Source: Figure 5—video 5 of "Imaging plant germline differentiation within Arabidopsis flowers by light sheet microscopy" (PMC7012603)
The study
The authors develop light sheet microscopy for live imaging of germ cells and neighbouring tissues in Arabidopsis thaliana flowers, using fluorescent reporter lines and detached floral buds kept in capillaries.

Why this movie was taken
It tests whether female meiosis can be filmed live. Each ovule carries a single megaspore mother cell (MMC), located centrally within the nucellus at the ovule tip. Because ovules are hidden inside the ovary, 0.85 mm buds were dissected (sepals, petals, stamens, stigma and valves removed) to expose ovules attached to the septum, then embedded in low melting point agarose. No mutant or drug treatment is described. Green: ASY1:eYFP, a meiotic protein that marks the MMC. Magenta: HTA10:RFP, a tagged histone H2A that marks chromatin in nuclei generally. Single view, 10x detection objective, one image every 10 min; printed clock 0.00 to 18.67 h. Scale bar 10 µm. Whether frames are single planes or projections is not stated here.

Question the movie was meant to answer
What happens to the chromatin and the ASY1 signal of the MMC over time, and with what timing?

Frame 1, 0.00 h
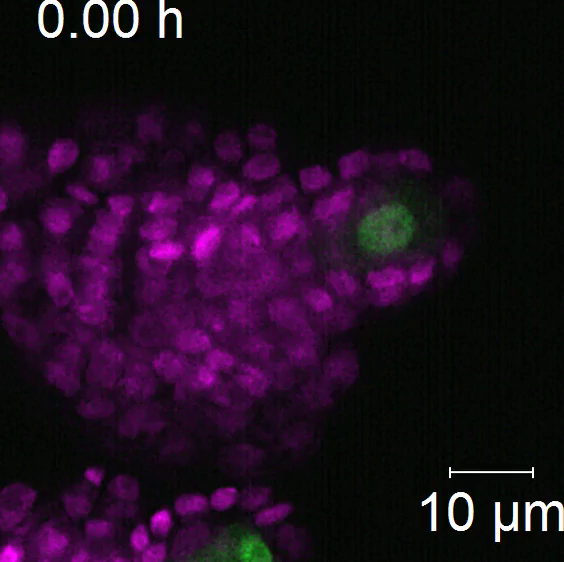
The ovule tip, the nucellus, holds one somatic-derived cell committed to meiosis, the megaspore mother cell (MMC), wrapped in a single layer of small epidermal cells. The broader tissue behind it is the chalaza, which gives rise to the integuments and joins the stalk to the septum. Normally the MMC recombines its homologous chromosomes, divides twice and yields four megaspores, of which one usually survives to form the embryo sac. ASY1 is a HORMA-domain protein of the meiotic chromosome axis. In other work it loads early in prophase I, supports pairing and crossover formation, and is depleted from axes as homologues synapse [PMC4504720]. Its pattern can therefore help time prophase, while HTA10 reports chromatin compaction and division.

Now the MMC is in prophase I: ASY1 fills a single intact nucleus about 7 µm across, larger than its neighbours' nuclei, with a mottled texture and only a faint cytoplasmic haze. Individual axes are not resolved, so early, mid and late prophase all stay open. HTA10 is weak there, perhaps because MMC chromatin is decondensed or carries little of this histone. Chalazal nuclei are mostly rounded and interphase-like; a few compact, bright ones may be condensing for mitosis, but one frame cannot show this. A neighbouring ovule, cut off by the edge of view, holds a compact, nucleus-like ASY1 body toward its tip, so it too has entered meiosis.

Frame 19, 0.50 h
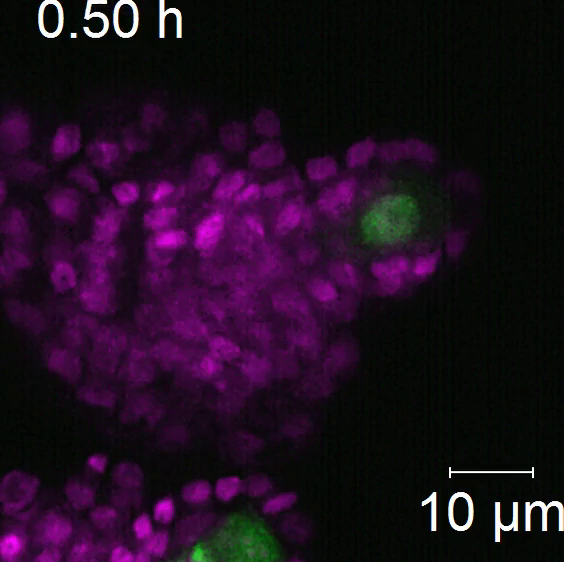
The MMC is still in prophase I with no visible step forward. ASY1 remains confined to one intact nucleus of about the same size, still mottled, and the slight differences in outline are within the frame-to-frame variation. Half an hour is short for this phase: in Arabidopsis male meiocytes prophase I lasts at least 20 h, because homologues must pair, recombine and synapse [PMC6559805].

The compact, HTA10-bright chalazal nuclei keep their shape and do not split. This weakens the earlier suggestion of mitosis, since plant cells usually pass from metaphase to anaphase within tens of minutes; they are more likely dense interphase nuclei.

The neighbouring ovule moves instead. Its tipward nucleus is intact at 0.17 h, then loses its ASY1 boundary within one 10-minute step, and a broad haze fills the cell by 0.33 h. The epidermal nuclei around it keep their arrangement, so envelope breakdown at the start of a meiotic division fits better than a change of optical section. By 0.50 h a few small HTA10 bodies stand out inside the haze, as condensed chromosomes would. A second, compact ASY1 patch comes into view on the chalazal side, so this cell may already have divided once, though the cropped view leaves the stage uncertain.

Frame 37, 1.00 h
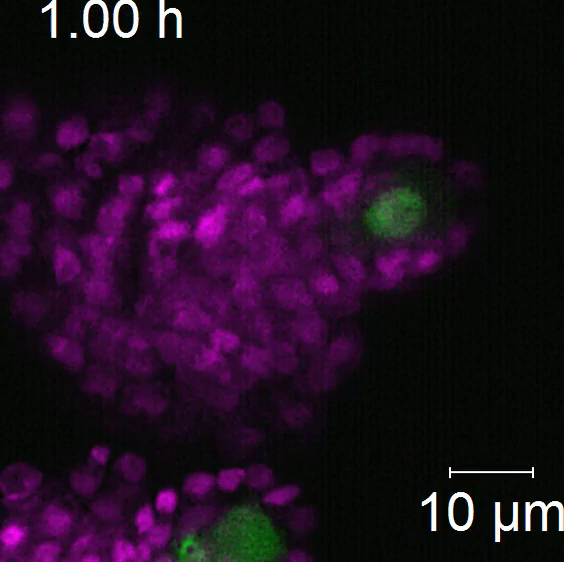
The MMC remains in prophase I: ASY1 still fills one intact, mottled nucleus about 7 µm across, with the same faint haze in the cytoplasm. Its slightly rounder outline is within earlier variation. An hour without visible change fits the slow work of pairing and recombination, although reorganisation of individual axes would be missed at this resolution.

The neighbouring ovule is in the middle of a division. At 0.67 h several small HTA10 bodies form a cluster inside the tipward ASY1 haze, best read as condensed chromosomes at prometaphase or metaphase; they are no longer distinct at 0.83 h, when the chromosomes may have separated or left the optical section. ASY1 stays spread through the cell as a fairly even pool, as expected while no nuclear envelope encloses it. On the chalazal side the compact ASY1 patch becomes a rim around a dark centre about 1–2 µm wide, beside weak HTA10. It may be a second nucleus with a nucleolus, or condensed clumps of the protein; the drift that brings it into view is too small to decide.

The bright chalazal nuclei of the main ovule still do not divide.

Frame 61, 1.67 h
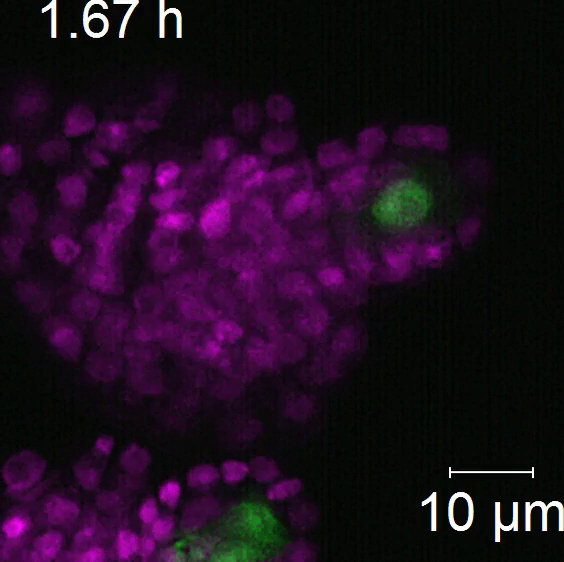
The MMC is still in prophase I after 40 more minutes: ASY1 stays in one intact, mottled nucleus about 7 µm across, with no release into the cytoplasm and no chromatin figure. ASY1 stands out slightly more against HTA10, but the surrounding nuclei also change in sharpness, so a shifted optical section explains this better than new axis loading. The whole ovule drifts by about 1 µm, which argues against nucellar growth as the cause.

The neighbouring ovule begins to rebuild nuclei. Its broad ASY1 pool starts to concentrate at 1.50 h, and by 1.67 h two brighter, rounded regions stand within it, one toward the tip and one deeper in the cell, separated by dimmer cytoplasm. This fits ASY1 being drawn into two new nuclei as envelopes close, about 1.3 h after the earlier release. With the separate ASY1 patch on the chalazal side, at least three ASY1-bearing bodies are now present, which favours meiosis II over meiosis I, probably giving a tetrad only partly in view.

The bright chalazal nuclei remain single, and several somatic nuclei show dark, nucleolus-like centres, supporting interphase.

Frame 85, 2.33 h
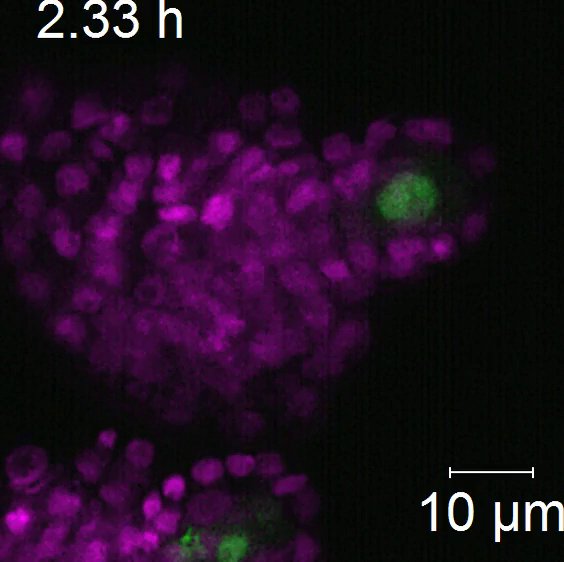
The main MMC holds in prophase I: ASY1 still fills one intact, mottled nucleus about 7 µm across, without spreading into the cytoplasm. Its chromosome axes probably continue to reorganise below the resolution here.

The neighbouring ovule changes much faster. At 1.83 h ASY1 fills two rounded bodies that look like new nuclei. By 2.00 h the tipward one has lost nearly all its ASY1, and the haze around it goes too, leaving a faint residue that does not recover. The second body, about 3–4 µm wide, keeps its ASY1 and sharpens, as does a speckled patch on the chalazal side. The surrounding nuclei keep their arrangement and brightness, so this is a loss from one cell rather than refocusing or bleaching. The cell is probably a micropylar megaspore starting to degenerate, since in Arabidopsis usually only the chalazal megaspore survives [PMC5858843]; a ruptured or acidified cell could lose or quench YFP this fast. Rapid proteolysis of ASY1 in a living cell is also possible, and HTA10 does not show death directly.

The bright chalazal nuclei stay single, and the main ovule drifts by slightly under 1 µm.

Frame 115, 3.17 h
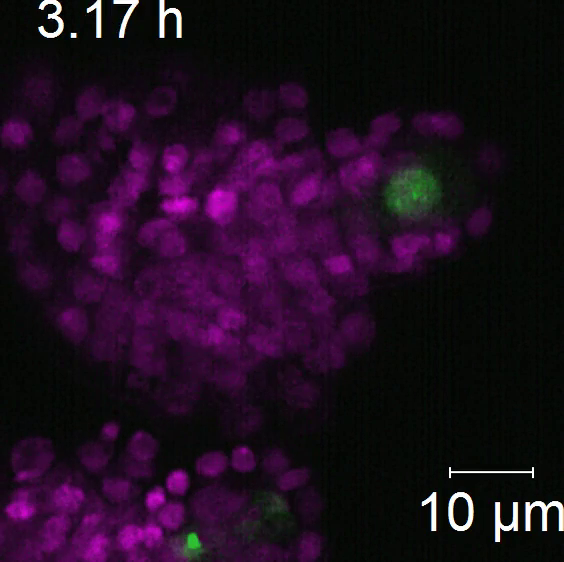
The main MMC is still in prophase I, but its ASY1 starts to reorganise. The nucleus stays intact, about 7 µm across, with no chromatin figure, while a few small bright ASY1 points stand out inside it from about 2.83 h and persist to 3.17 h as the overall signal barely changes. ASY1 may be leaving the axes and clustering as prophase ends, though the axes themselves are not resolved.

The neighbouring ovule loses a second ASY1 body. The 3–4 µm nucleus-like body is bright at 2.83 h, shrinks to faint streaks at 3.00 h and is essentially gone at 3.17 h, an hour after the tipward one. Both came from the same haze, so they are probably the two micropylar megaspores, failing one after the other. The chalazal patch behaves differently: its speckles draw together into one intense spot about 2 µm wide, over weaker, rounded ASY1 that remains. Nearby nuclei stay in place, which favours real and cell-specific change. The spot may be an aggregate of ASY1 that is excluded from the nucleus; degradation or stress cannot be ruled out.

The bright chalazal nuclei of the main ovule remain undivided.

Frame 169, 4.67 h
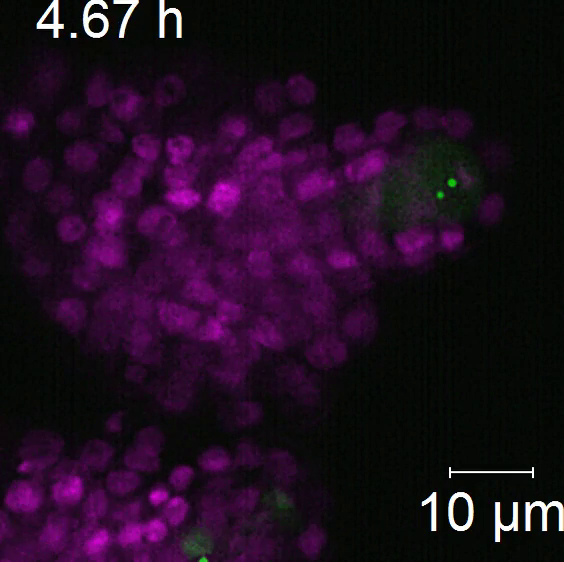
The megaspore mother cell (MMC) leaves prophase I and passes through metaphase I into anaphase I. At 3.33 h the nucleus is intact with bright ASY1 points; at 3.50 h ASY1 dims and its edge blurs; by 3.67 h it is a dim haze through the whole cell, so the nuclear envelope probably breaks down around 3.5 h. Surrounding nuclei stay in place, so a focal shift is unlikely. The recording therefore probably began in late prophase I.

HTA10 now shows the chromosomes: an irregular mass at 3.67 h becomes a bar about 4 µm long across the ovule axis at 3.83–4.00 h, the expected metaphase I plate, and loosens into two or three bodies by 4.33 h. At 4.50 h the centre is empty and HTA10 bodies lie toward the chalazal and micropylar ends, about 9 µm apart, so homologues have separated. Metaphase to anaphase within about an hour matches Arabidopsis male meiocytes, where the two together last about 1 h [PMC6559805].

One or two ASY1 foci, about 1 µm wide, move about the cell. Bright points were already present inside the nucleus, so these foci are probably clusters left after the release rather than newly assembled in the cytoplasm. The neighbour keeps a rounded chalazal ASY1 nucleus with its bright spot now beside it.

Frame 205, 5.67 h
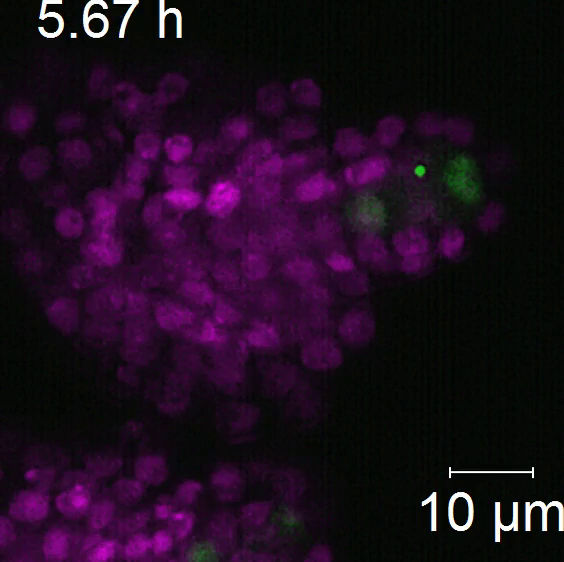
The MMC completes the first meiotic division and enters a two-nucleus, dyad-like stage, probably telophase I passing into interkinesis. Faint ASY1 patches gather around the separated HTA10 masses by 5.00 h, sharpen as the haze clears, and form two separate nuclei by about 5.33 h, roughly 12 µm apart along the ovule axis. Envelope breakdown to nuclear re-formation thus takes somewhat under two hours. The released ASY1 is probably re-imported once new envelopes close, though fresh synthesis could contribute. The micropylar nucleus shines brighter in ASY1, while HTA10 is clearer in the chalazal one; this may reflect focal depth rather than fate. No dividing wall is resolved.

The two ASY1 foci become one larger spot by 4.83 h, probably by fusion. It passes close to the micropylar nucleus at about 5.17 h and then stays in the cytoplasm between the nuclei, supporting an aggregate that is not re-imported.

The neighbouring ovule changes little: a rounded ASY1 nucleus persists on its chalazal side, and the tipward cells that lost ASY1 keep only a faint residue, as expected for a cell already past meiosis II.

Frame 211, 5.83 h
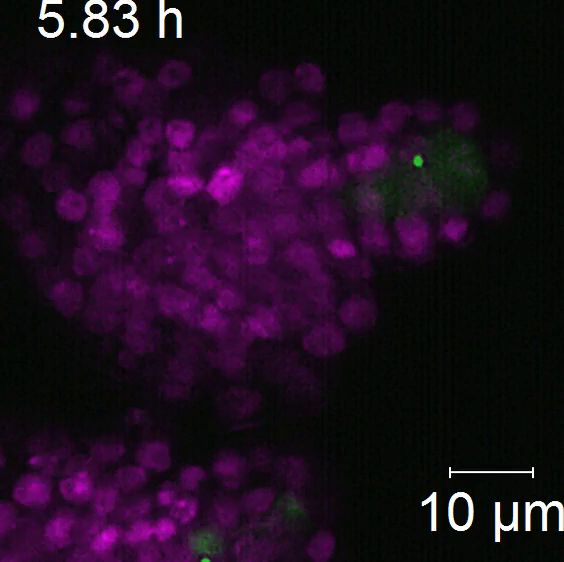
The two-nucleus cell pair enters meiosis II: within one 10-min interval both nuclei lose their ASY1 boundary, and the protein spreads as a dim haze through the space that had been nearly clear between and around them. This probably marks envelope breakdown at prometaphase II, repeating the release seen around 3.5 h. Both ovules drift together by about 1.5 µm, but the neighbouring nuclei keep their arrangement, so refocusing alone would not redistribute ASY1 this way. Interkinesis therefore lasts only about half an hour. Near-simultaneous breakdown suggests a shared cell-cycle signal, perhaps through connected cytoplasm, though any wall is unresolved. HTA10 remains faint toward the chalazal end, without a clear metaphase plate.

The bright ASY1 spot stays in place, supporting a cytoplasmic aggregate.

The neighbouring ovule keeps its rounded chalazal ASY1 nucleus and the faint tipward residue, and the bright spot comes back into view beside the nucleus as the tissue drifts. Its tipward cell made the same nuclear-to-haze step between 0.17 and 0.33 h, so the neighbour runs about five and a half hours ahead.

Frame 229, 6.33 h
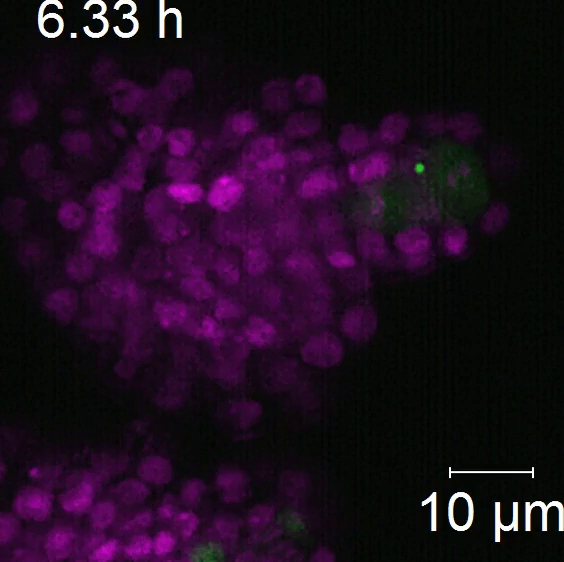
The dividing pair stays in meiosis II, about half an hour after envelope breakdown, and its chromosomes are probably condensed at prometaphase or metaphase II. ASY1 remains a dim cytoplasmic haze with no nuclear boundary re-forming. By 6.33 h, small irregular HTA10 patches stand out within it, one toward the chalazal end and a speckled cluster toward the micropyle, about 10 µm apart. They are too faint to resolve plates or show that sister chromatids have separated.

The haze also resolves into two domains, the micropylar one larger, separated by an ASY1-poor band with weak HTA10. This fits two dyad compartments divided by a young wall or by a band of organelles that excludes ASY1, although no wall is visible and a small focal change could sharpen the gap. If a partition exists, the shared cytoplasm I proposed for synchronising breakdown may be limited.

The compact ASY1 spot persists beside this band, still not dispersing. The neighbouring ovule keeps its two ASY1 patches, and its bright spot leaves the view with drift.

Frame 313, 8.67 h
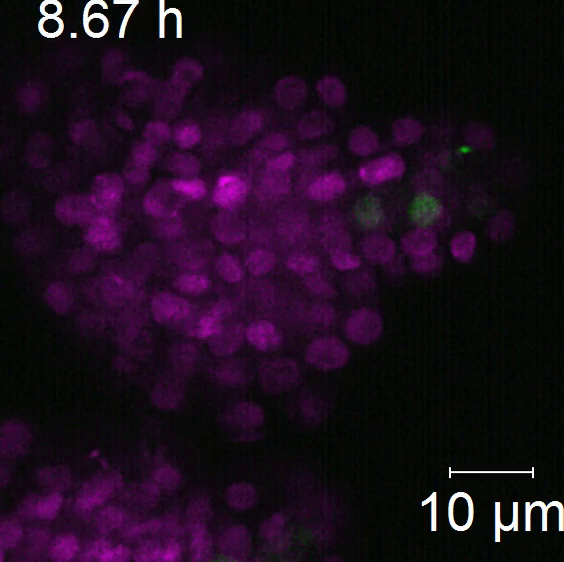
The dividing pair completes meiosis II and forms a tetrad of four megaspore nuclei. By 6.50–6.67 h the HTA10 clusters give way to separate small bodies, with the micropylar ones at opposite flanks of the cell, so sister chromatids have probably separated. ASY1 draws into four patches by 7.00 h and fills four rounded nuclei by 7.50 h as the haze clears, probably re-entering as new envelopes close. Both divisions together take about four hours.

The two chalazal nuclei lie along the ovule axis, about 6 µm apart, while the micropylar pair lies across it, a T-shaped tetrad. From 6.50 h a thin transverse line appears between the inner chalazal nucleus and the micropylar pair. It could be the first-division wall, where wild-type ovules lay down a strong callose band [PMC5858843], but neither marker labels walls.

Both micropylar nuclei then lose almost all their ASY1 between 8.00 and 8.33 h. The chalazal nuclei do not dim, the inner one even brightens slightly, and nearby epidermal nuclei hold their outlines, so bleaching or refocusing is unlikely. In Arabidopsis usually only the chalazal-most megaspore survives, so this is probably early degeneration, the same order as in the neighbouring ovule; selective ASY1 turnover would look alike. The cytoplasmic aggregate beside them dims in the same step.

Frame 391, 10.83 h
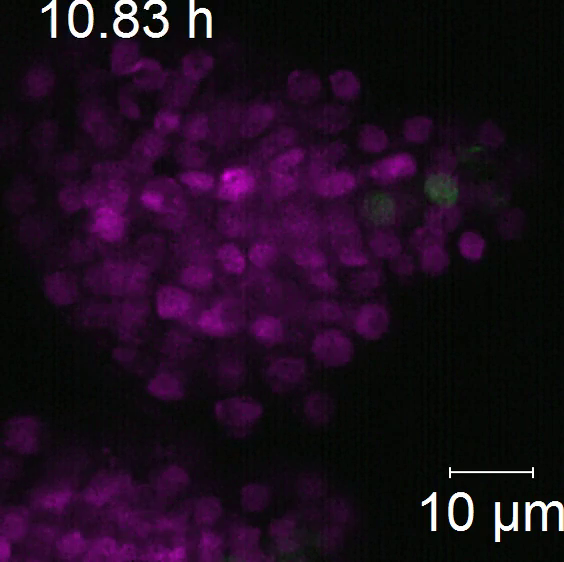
The tetrad is now in a post-meiotic holding phase: the two chalazal megaspores keep intact, ASY1-positive nuclei for another two hours, with no new envelope breakdown or division. The nucleus nearer the micropyle slides steadily about 2 µm toward the ovule flank, whereas the chalazal-most one moves only with the surrounding tissue. This is real movement inside the nucellus, perhaps repositioning by the cytoskeleton, a growing vacuole or shape changes in neighbouring megaspores.

The micropylar nuclei do not regain ASY1, so their earlier loss was not a brief focal flicker. By 10.00–10.83 h the compact aggregate there becomes a thin, fainter streak amid weak patches. It may be dispersing, or squeezed between collapsing megaspores, but no HTA10 change demonstrates death.

The brighter ASY1 nucleus I called "inner" is the second from the chalaza. Because the chalazal-most megaspore usually survives, ASY1 brightness probably reports retained protein rather than fate.

The bright somatic nuclei still do not divide.

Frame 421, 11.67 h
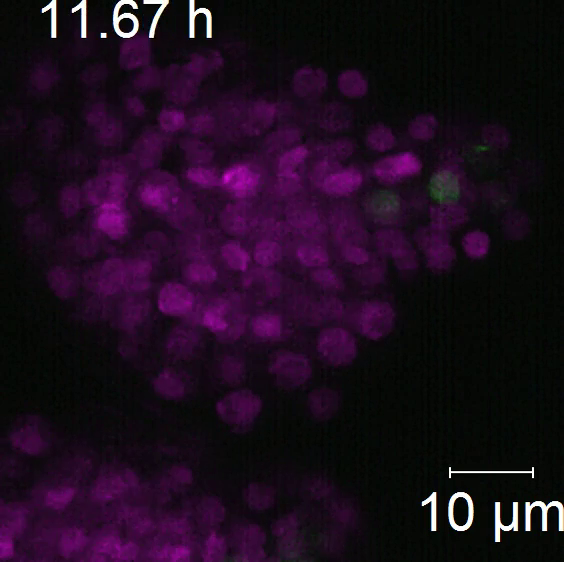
The tetrad stays in its post-meiotic holding phase. The two chalazal megaspores keep intact, rounded, ASY1-positive nuclei, with no envelope breakdown or division. Their spacing stays near 7 µm, and both now shift only with the surrounding tissue, by about 0.5 µm, so the second nucleus's earlier slide toward the flank has paused.

The chalazal-most nucleus looks slightly dimmer in ASY1, leaving its weak HTA10 relatively more apparent. It may be slowly turning over leftover ASY1 as it leaves the meiotic programme, but the change is close to frame-to-frame variation. The second nucleus stays brighter, and neither shows the enlargement that would suggest a functional megaspore has been selected.

The micropylar nuclei still do not regain ASY1. The streak beside them persists and shortens into a compact sliver, so it is not simply dispersing; a persistent aggregate, perhaps pressed between shrinking megaspores, fits better, though collapse itself is not visible.

The HTA10-bright chalazal nuclei vary in texture but remain undivided.

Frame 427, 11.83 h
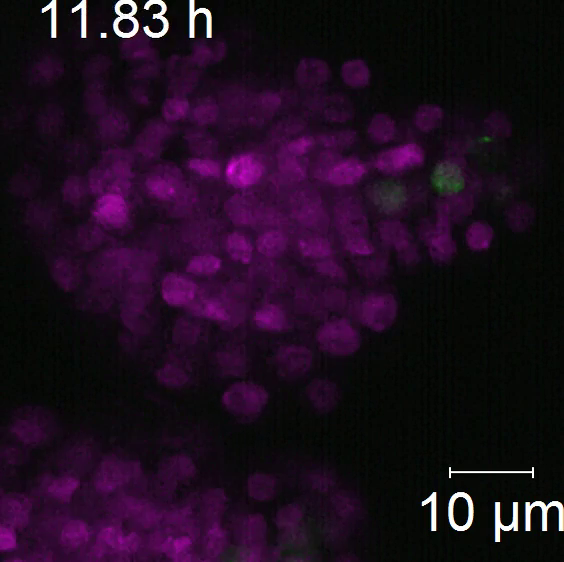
The tetrad stays in its holding phase over this single 10-minute step. Both chalazal megaspores keep ASY1 in rounded nuclei about 7 µm apart, and they move only with the whole ovule, by about 1 µm. The chalazal-most nucleus looks slightly wider and softer-edged, but ASY1 does not spill into its cytoplasm as it did at the meiotic envelope breakdowns. Many somatic nuclei change in section at the same time, so a small focal shift explains this better than swelling or the first mitosis of a functional megaspore. The second nucleus still retains more ASY1.

The compact ASY1 sliver persists near the micropyle, and the nuclei there do not regain the protein, so nothing new supports or excludes degeneration of those megaspores.

The brightest HTA10-labelled chalazal nucleus now appears as a sharper, rounded body with a patchy interior. That pattern favours an intact interphase nucleus, with clumped chromatin and perhaps a nucleolus, over condensed mitotic chromosomes.

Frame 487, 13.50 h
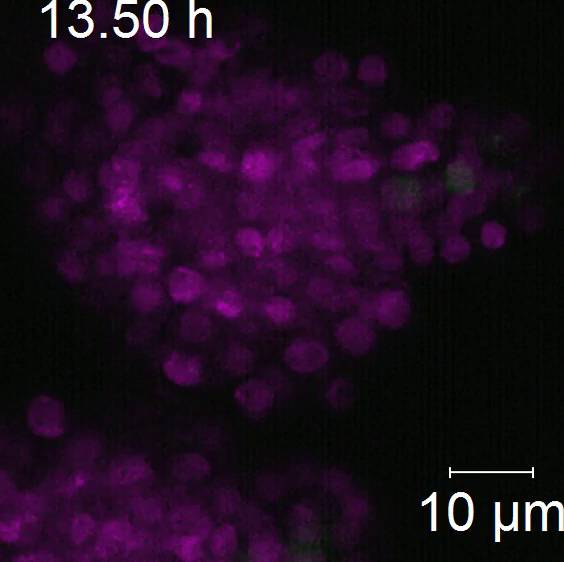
The tetrad is shedding its leftover meiotic protein: ASY1 fades in both chalazal megaspores, most clearly from about 12.67 h onward, yet each nucleus keeps its rounded outline. By 13.50 h the second nucleus has lost nearly half its signal and the chalazal-most about a quarter. The protein does not spread into the cytoplasm, so gradual turnover as these cells leave the meiotic programme fits better than a new envelope breakdown. The chalazal-most nucleus had dimmed only slowly over the previous five hours under the same illumination, so steady bleaching does not explain the quicker loss, but the optical section is also shifting, so only part of the fading may be biological.

From about 12.33–12.83 h a rounded HTA10-labelled body, about 4 µm wide, becomes distinct at the second megaspore, overlapping its ASY1. The megaspore may be regaining this histone, or a somatic nucleus at another depth may be coming into section.

The micropylar sliver fades too, leaving only a faint haze by 13.50 h; it may finally be dispersing or may have left focus. Both megaspores stay about 6.5–7 µm apart and move with the whole ovule, so this is not migration. No functional megaspore enlarges visibly. Chalazal HTA10 patches alter without a mitotic figure.

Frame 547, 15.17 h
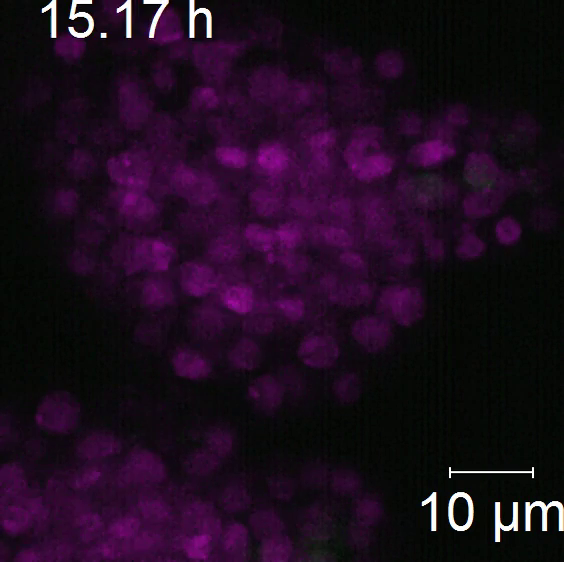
The tetrad keeps losing its leftover meiotic protein: ASY1 dims steadily in both chalazal megaspores, faster in the second, so that by 15.17 h the two are about equally faint though still clearly above background. No cytoplasmic haze appears. This continues to fit gradual turnover better than envelope breakdown, with bleaching and refocusing still possible contributors.

The rounded HTA10-labelled body at the second megaspore persists and grows more distinct as ASY1 falls, but it is not perfectly matched to the ASY1: it tends to sit up to about 1.5 µm to one side. The megaspore may be rebuilding its chromatin after meiosis with ASY1 left in part of the nucleus, but the offset also fits a separate somatic nucleus sliding into section over it. The two megaspores stay roughly 6–7 µm apart and move about 2–3 µm, mostly with the whole ovule; neither visibly enlarges, so no functional megaspore is evident.

In the chalaza, HTA10-bright nuclei change in brightness and outline without a mitotic figure. One epidermal nucleus near the tip now shows a chromatin rim around a dark, nucleolus-like centre, consistent with interphase.

